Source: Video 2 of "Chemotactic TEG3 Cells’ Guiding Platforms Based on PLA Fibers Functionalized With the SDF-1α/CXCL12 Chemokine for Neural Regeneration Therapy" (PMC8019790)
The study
The authors culture TEG3 cells, an immortalised line derived from rat olfactory ensheathing cells (glia of the olfactory system), with aligned electrospun poly(lactic acid) (PLA) nanofibers. They test how fiber diameter, the coating of the dish (permissive laminin or inhibitory CSPG) and a chemokine bound to the fibers affect the cells.

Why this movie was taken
It is part of the live description of TEG3 cells with fibers of 950 nm average diameter. Single greyscale transmitted-light view (looks like phase contrast), with no fluorescent marker, printed clock or scale bar. The text cites it where laminin-coated coverslips are described, but the coating is not stated for this file, nor whether the fiber carries chemokine. The methods give a 20X objective and one image every 8 min for 25 h (190 frames); this file has 303 frames, so its timing is uncertain.

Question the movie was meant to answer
How do TEG3 cells behave over time in the presence of a 950 nm fiber, in shape, position and contact with one another?

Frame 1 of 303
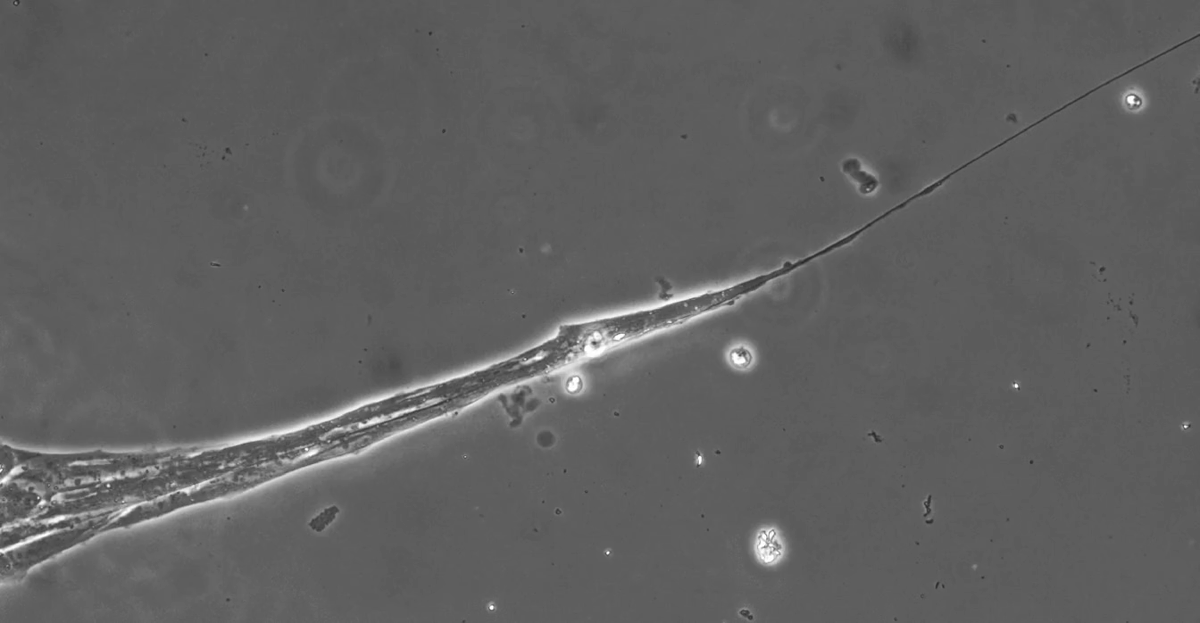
TEG3 cells are glia derived from olfactory ensheathing cells, which in the olfactory nerve wrap bundles of unmyelinated axons (PMC4974551). Here a PLA fiber about 950 nm wide offers them a comparable line to follow. In glia generally, integrin adhesions grip the substrate and actin pushes the leading process forward; in migrating olfactory ensheathing cells active myosin II is highest at the leading front and sets the direction in which the cell body follows (PMC5498622). Cell-cell adhesions let neighbours move as a group. A narrow fiber restricts adhesion to one axis, so cells tend to become long and bipolar. The movie asks whether they advance, stay together or let go.

At the start, the cells are already gathered into a tapering, multicellular cord. Elongated bodies lie side by side along its axis, and the cord broadens at its rear, where it probably joins a larger cell mass. The bright halo along its edges suggests a thick bundle rather than cells spread flat. Ahead of it, a thin process with small swellings hugs the fiber, and beyond that the fiber looks bare. Almost no cell is spread on the surrounding dish; only a few rounded, refractile cells, probably dying or unattached, lie there. Attraction to the fiber, cohesion between cells or a dish that is hard to grip could each produce this arrangement, and one frame cannot show whether the cord is advancing, under tension or retracting.

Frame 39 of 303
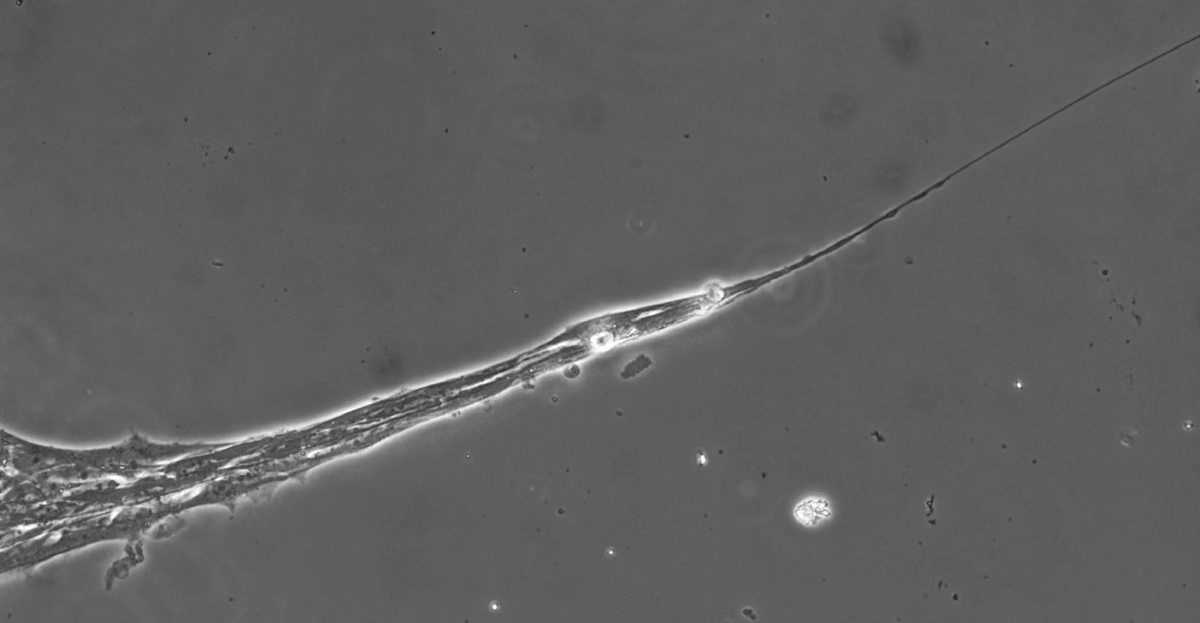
The cord holds its place on the fiber while the cells within and along it rearrange. The front has made no clear advance: the thin process still tapers out near the same point, though its swellings have shifted, so cytoplasm or small cell bodies are probably moving inside it. The blunt shoulder behind the tip has smoothed, and lengthwise bright gaps between cells now reach further forward, suggesting that elongated neighbours are sliding past one another while staying joined.

The rear has changed most. Its margins, smooth at first, now bear short pointed protrusions, and it has broadened a little. These could be new actin-driven adhesions to the dish or strands left under tension as the edge pulls inward; their shape alone cannot tell.

One rounded cell stays on the cord, while others seem to catch near the tip and shift rearward, though I cannot follow each one with certainty. The loose clump on the dish drifts and never spreads, supporting the idea that it is dead or unattached.

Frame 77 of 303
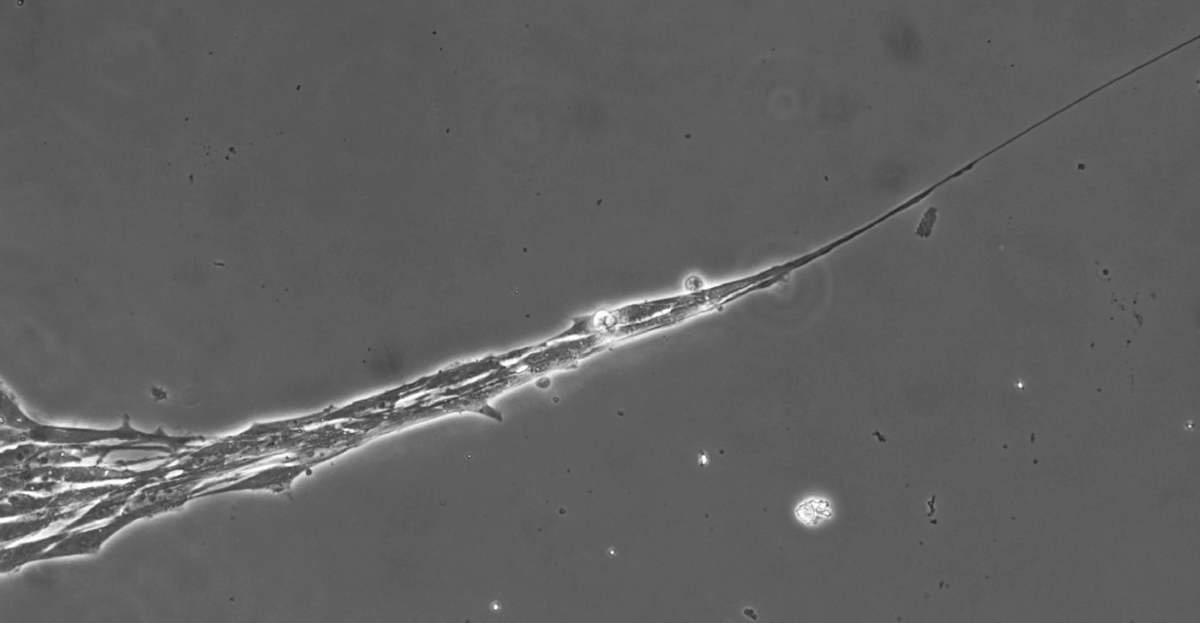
The cells at the rear of the cord are loosening from one another without leaving it. The gaps between them widen gradually, most clearly late in the interval, so a tight bundle now resolves into separate spindle-shaped cells joined by slender bridges. Adhesion is probably being reduced to fewer contacts as each cell pulls and slides along its own axis. Flattening onto the dish could also open these gaps, and the inward-curving margins between pointed corners fit an edge under tension between anchor points.

Farther forward, cells beside the persistent rounded cell push out short projections on both flanks. The upper ones later shrink, while a pointed one remains on the lower side. This turnover suggests active probing of the surroundings, but none becomes a cell migrating away.

At the front, the leading swelling shifts slightly outward along the fiber, mostly early, then nearly stalls. That is a small extension of the leading process, while the cord as a whole stays put.

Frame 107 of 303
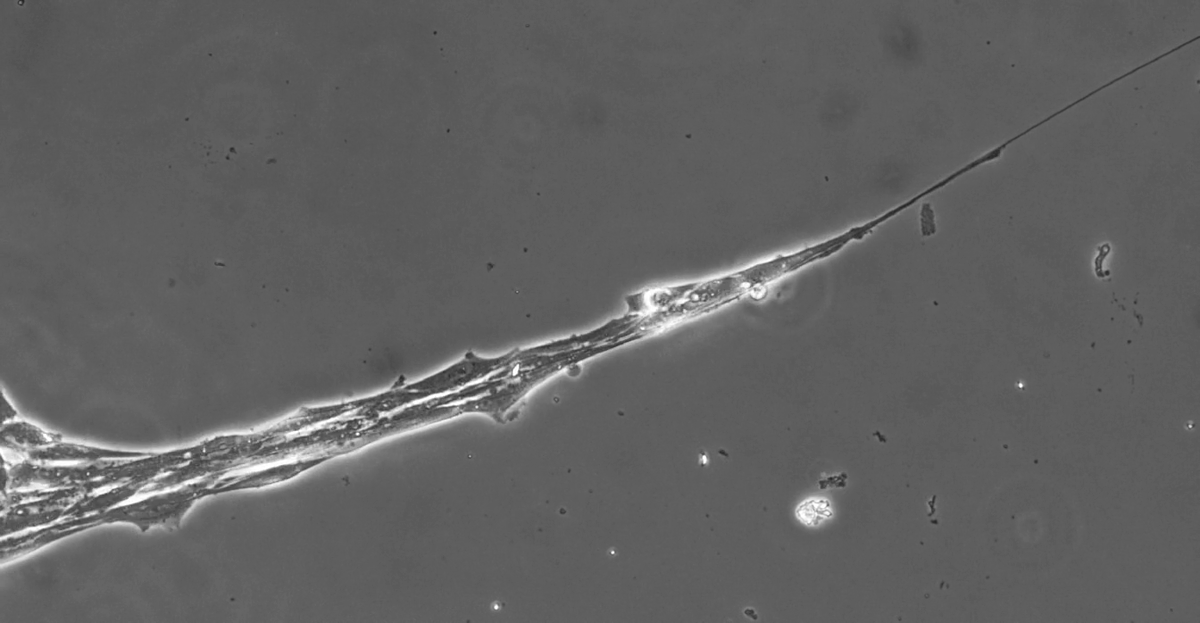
The cells are now moving outward along the fiber as a group, so the cord no longer stays put. The thick front advances by about two rounded-cell widths and gains on the leading swelling, which creeps outward at roughly half that pace. That fits a leading process gripping the fiber while the cell bodies are drawn up behind it, probably by myosin, which in migrating olfactory ensheathing cells is most active at the leading front (PMC5498622). Two rounded cells travel forward too, one crossing from the upper flank to the lower, probably carried on moving neighbours.

The rear supplies cells to this advance, and one divides there. At the upper margin, partly beyond the limit of view, a cell swells and rounds around a fine tether, becomes two touching bodies, and both flatten within a few frames: the first mitosis I can see. Ahead of it the upper strand closes against the bundle, its gap disappears late in the interval, and a bulging cell slides forward along that margin. This weakens my earlier suggestion of progressive loosening: the gaps look more like temporary spaces between cells on the move.

On the lower margin, the spur midway along the cord stays nearly fixed, and a new pointed protrusion farther back forms and persists. These are probably anchors to the dish that cells move past. No cell visibly leaves the group.

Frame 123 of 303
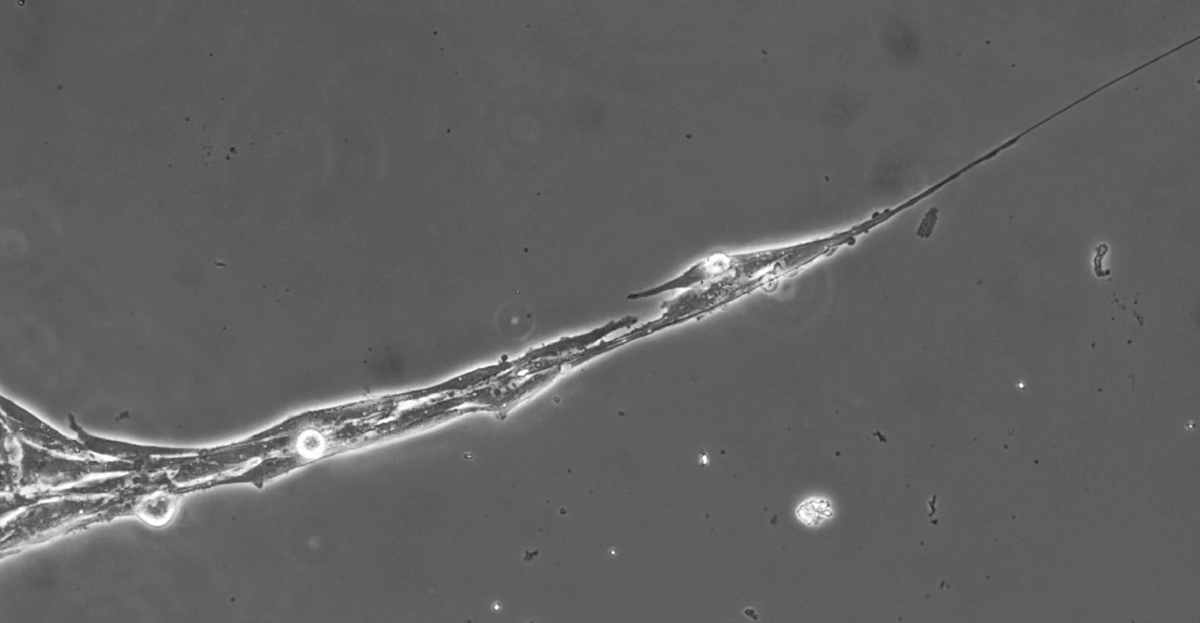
Cells at the rear of the cord are rounding up while cells near the front keep pulling forward. By the end, two bright spheres sit at the rear where spindle cells had been. One starts as a refractile, elongated body before becoming round; the other appears late on the lower margin, close to where the pointed protrusion has vanished. Such rapid rounding, probably with adhesions released and cortical actomyosin tightened, suits mitosis in an immortalised line. Cell death or detachment would also fit until daughters appear.

Near the front, the refractile cell on the upper flank advances together with a dark tail that ends free beside the cord. The strand behind it now has a distinct tip. The tail seems to run beneath the refractile body into a spread, dark cell, so a migrating neighbour may be carrying the round one, though I cannot fully separate the two.

The thick front keeps moving outward at about its earlier pace, roughly one rounded-cell width over the interval, and the leading process lengthens about half as much. The midway spur shrinks, so these anchors are temporary.

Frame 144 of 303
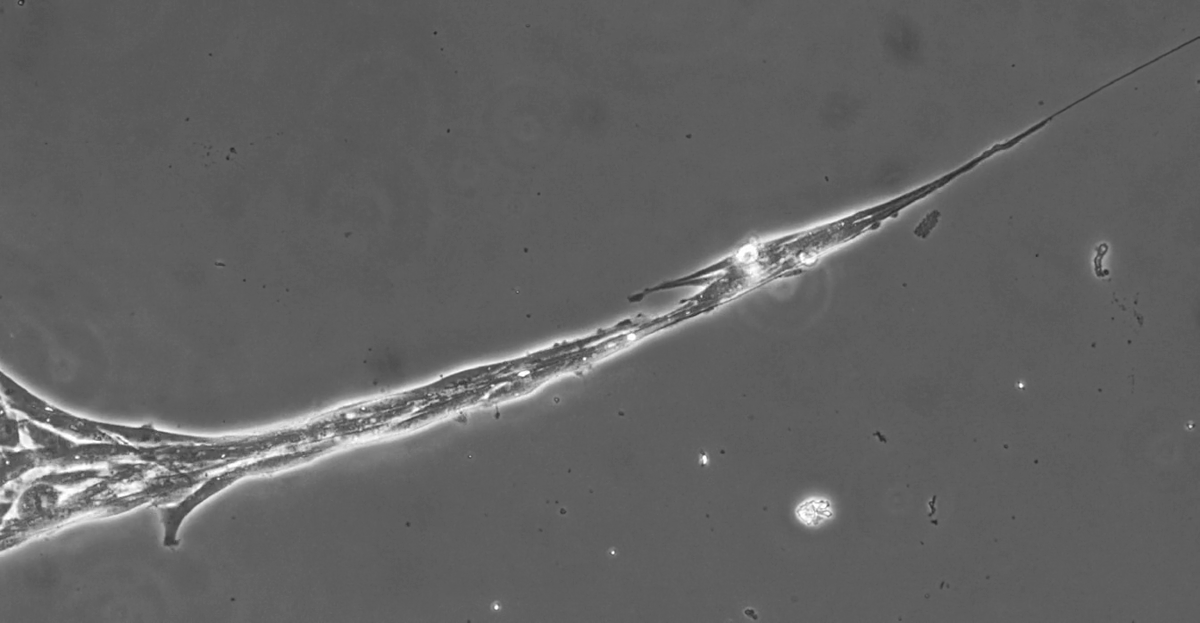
The two rounded cells at the rear both divide and their daughters flatten back into the group, so the rounding was mitosis rather than death or detachment. The one within the cord splits first into two bright bodies in line with the cord, which lose their round outline within about three frames. The one on the lower margin stays round a little longer, then shows a cleft and becomes two adjoining bodies that sink into low bulges as they regain adhesion.

Where the forward daughter on that margin flattened, a process then reaches onto the dish almost at once, so it is probably this daughter re-spreading. It lengthens quickly, then its flared foot holds nearly still while the shaft becomes slender, as expected of a new adhesion bearing tension. The cell stays joined to the cord.

At the front, the leading swelling and the thick front both continue outward, somewhat faster than before. The upper refractile body and the spread cell beneath it move forward while the tail tip barely shifts, so the tail stretches. Its rear adhesion probably has yet to release, while traction pulls the body along.

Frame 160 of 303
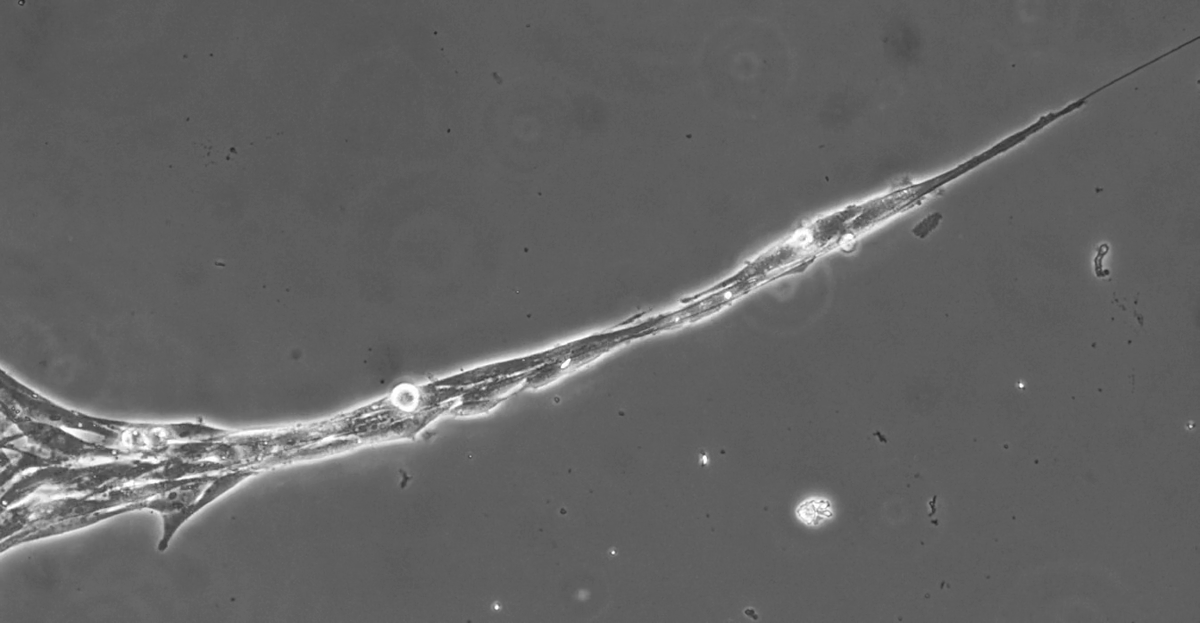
Cells keep dividing inside the cord while its front advances. At the rear, a large pale cell rounds among its neighbours and separates into two bodies; beside it another becomes a bright sphere, then two touching bodies that flatten among their neighbours. Later a cell near the upper margin rounds up and has become a close pair by the end. These sequences are mitoses, and in each the daughters lie roughly along the cord. Midway along, one cell bulges briefly from the lower flank and another rounds up later on the upper flank; their outcomes are unclear. Division thus adds cells without breaking up the group.

At the front, the leading process extends and the two refractile cells move outward. The tail of the spread cell beside them holds its position at first, then in a single step folds against the cord and shifts forward, as expected when a rear adhesion releases.

The process reaching onto the dish keeps its tip almost fixed while its base broadens and its foot narrows, fitting a tensioned anchor rather than a departing cell.

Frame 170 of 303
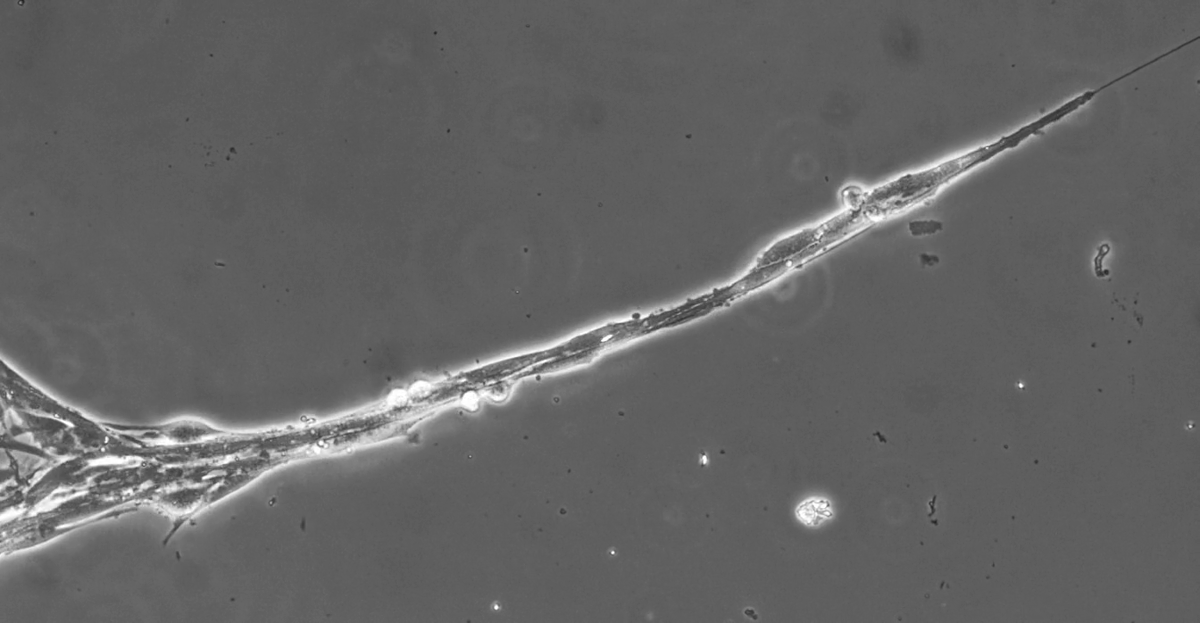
Two cells midway along the cord divide, and both pairs of daughters stay on it. The sphere on the upper flank holds its shape for most of the interval, then becomes two touching bodies. A second cell rounds up on the lower flank and also ends as a pair. This resolves the upper cell's unclear fate in my last note. Both pairs lie roughly along the cord, perhaps because elongated cells tend to place their spindles along their long axis.

Near the front, the thick region and the two refractile cells move outward while the leading process extends little. The spread cell's tail holds again for most of the interval, then shortens abruptly into a blunt rear, so it lets go of the cord in steps.

At the rear, the cell in the dish anchor gathers its cytoplasm late into a lens-shaped bulge at the cord's margin, leaving a thin strand to the fixed foot, and a cell on the opposite margin bulges in the same way. This looks like the start of mitotic rounding, with a retraction strand left on the dish, more than an adhesion giving way. In other cells such strands keep a rounding cell tied to the sites it gripped (PMC7614879).

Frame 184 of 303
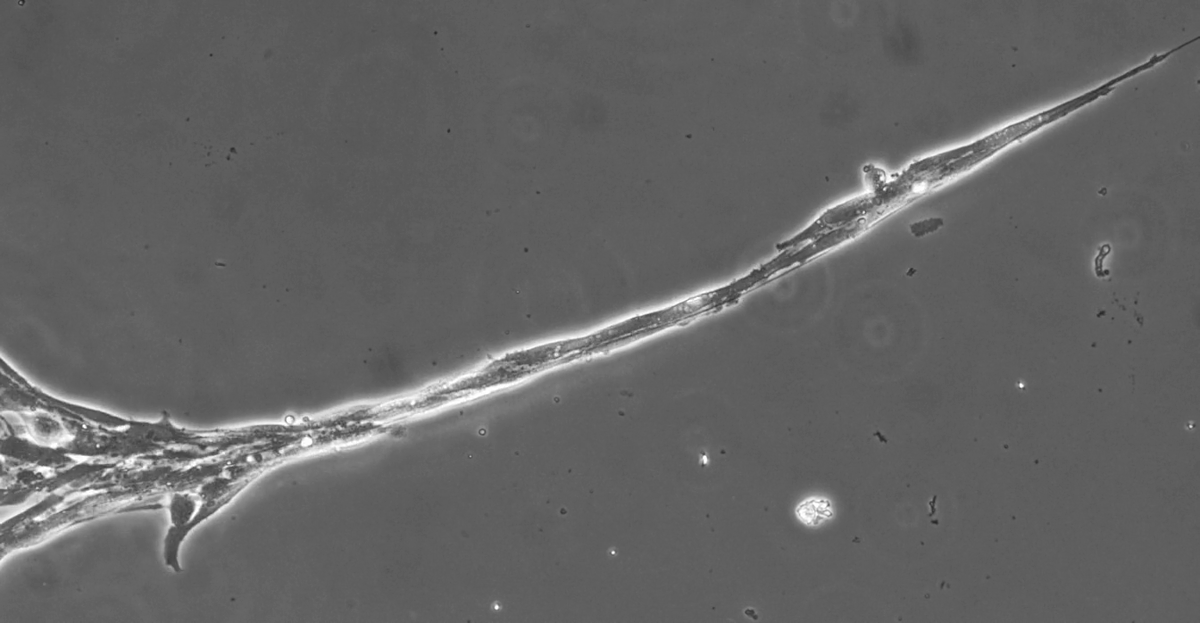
Division now shifts to the broad rear of the cord, where cells round up, split and rejoin the group while the front keeps advancing. The two bulging cells on opposite margins become spheres. The upper one soon forms a pair that flattens into two spindle shapes lined up along the edge, and the lower one, at the dish anchor, divides slightly later. A third sphere, farther back, stays round longer, then also splits into two bodies that sink into the margin. The earlier midway pairs have merged back into the cord, so daughters regain adhesion and an elongated shape quickly.

The anchor was thus emptied by mitotic rounding, and its foot never let go. The strand to it thickens while the mother is still round, perhaps with cytoplasm from a neighbour. After the split, the rear daughter darkens and settles over its base while the strand lengthens again. In other cells, daughters re-spread along retraction fibers into their mother's footprint (PMC7614879), and this one probably does the same.

At the front, the leading process speeds up late along the fiber, and the thick region follows. The refractile cell on the upper flank becomes irregular and beaded, possibly blebbing or dying.

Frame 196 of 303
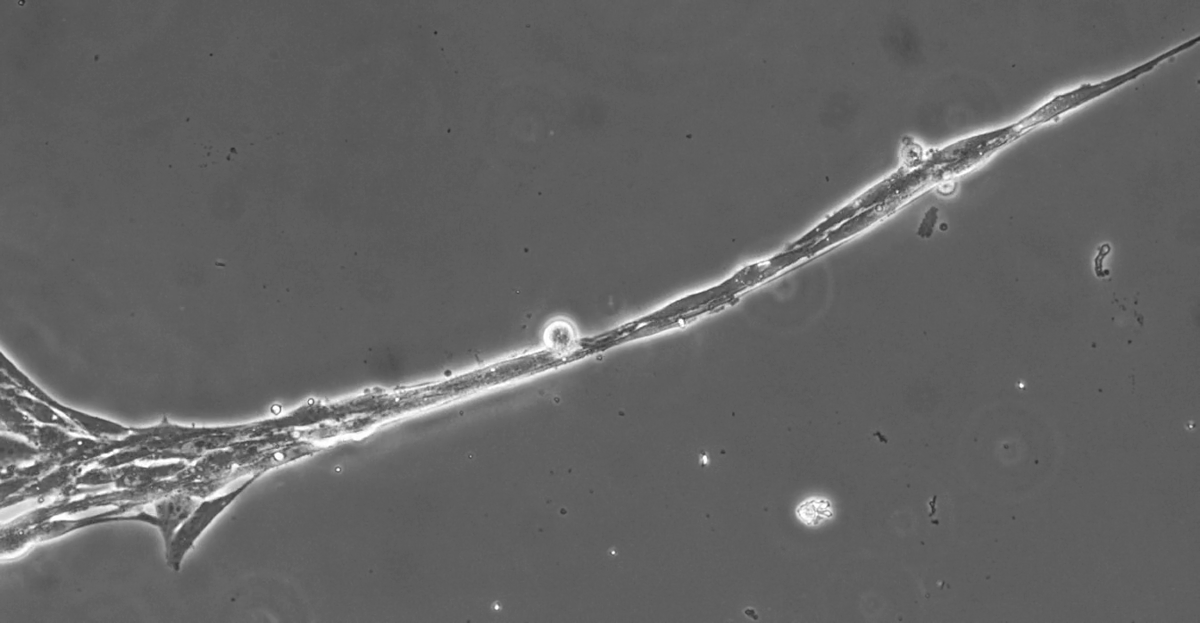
Division continues at the rear and now moves forward along the cord. Inside the rear, one cell rounds up and shows a dark bar across its middle, probably chromosomes aligned at metaphase. It then becomes two touching bodies that quickly flatten among their neighbours. Where the cord narrows, a second cell rounds up on the lower margin, elongates into an apparent pair and flattens by the end. Late on, a third bulges from the upper flank midway along and becomes a sphere; its outcome is still open.

The dish anchor keeps its foot fixed while its base spreads and a gap opens within it, leaving a slender dark strand running from the foot to the cord farther forward. Two cells probably now share this adhesion under tension.

At the front, the thick region moves outward and the leading process thickens, while its swelling passes out of view. The beaded cell also shifts forward and still looks vesiculated, consistent with blebbing or dying. Its companion bulges from the lower flank late as a pale rounded body, perhaps loosening its hold.

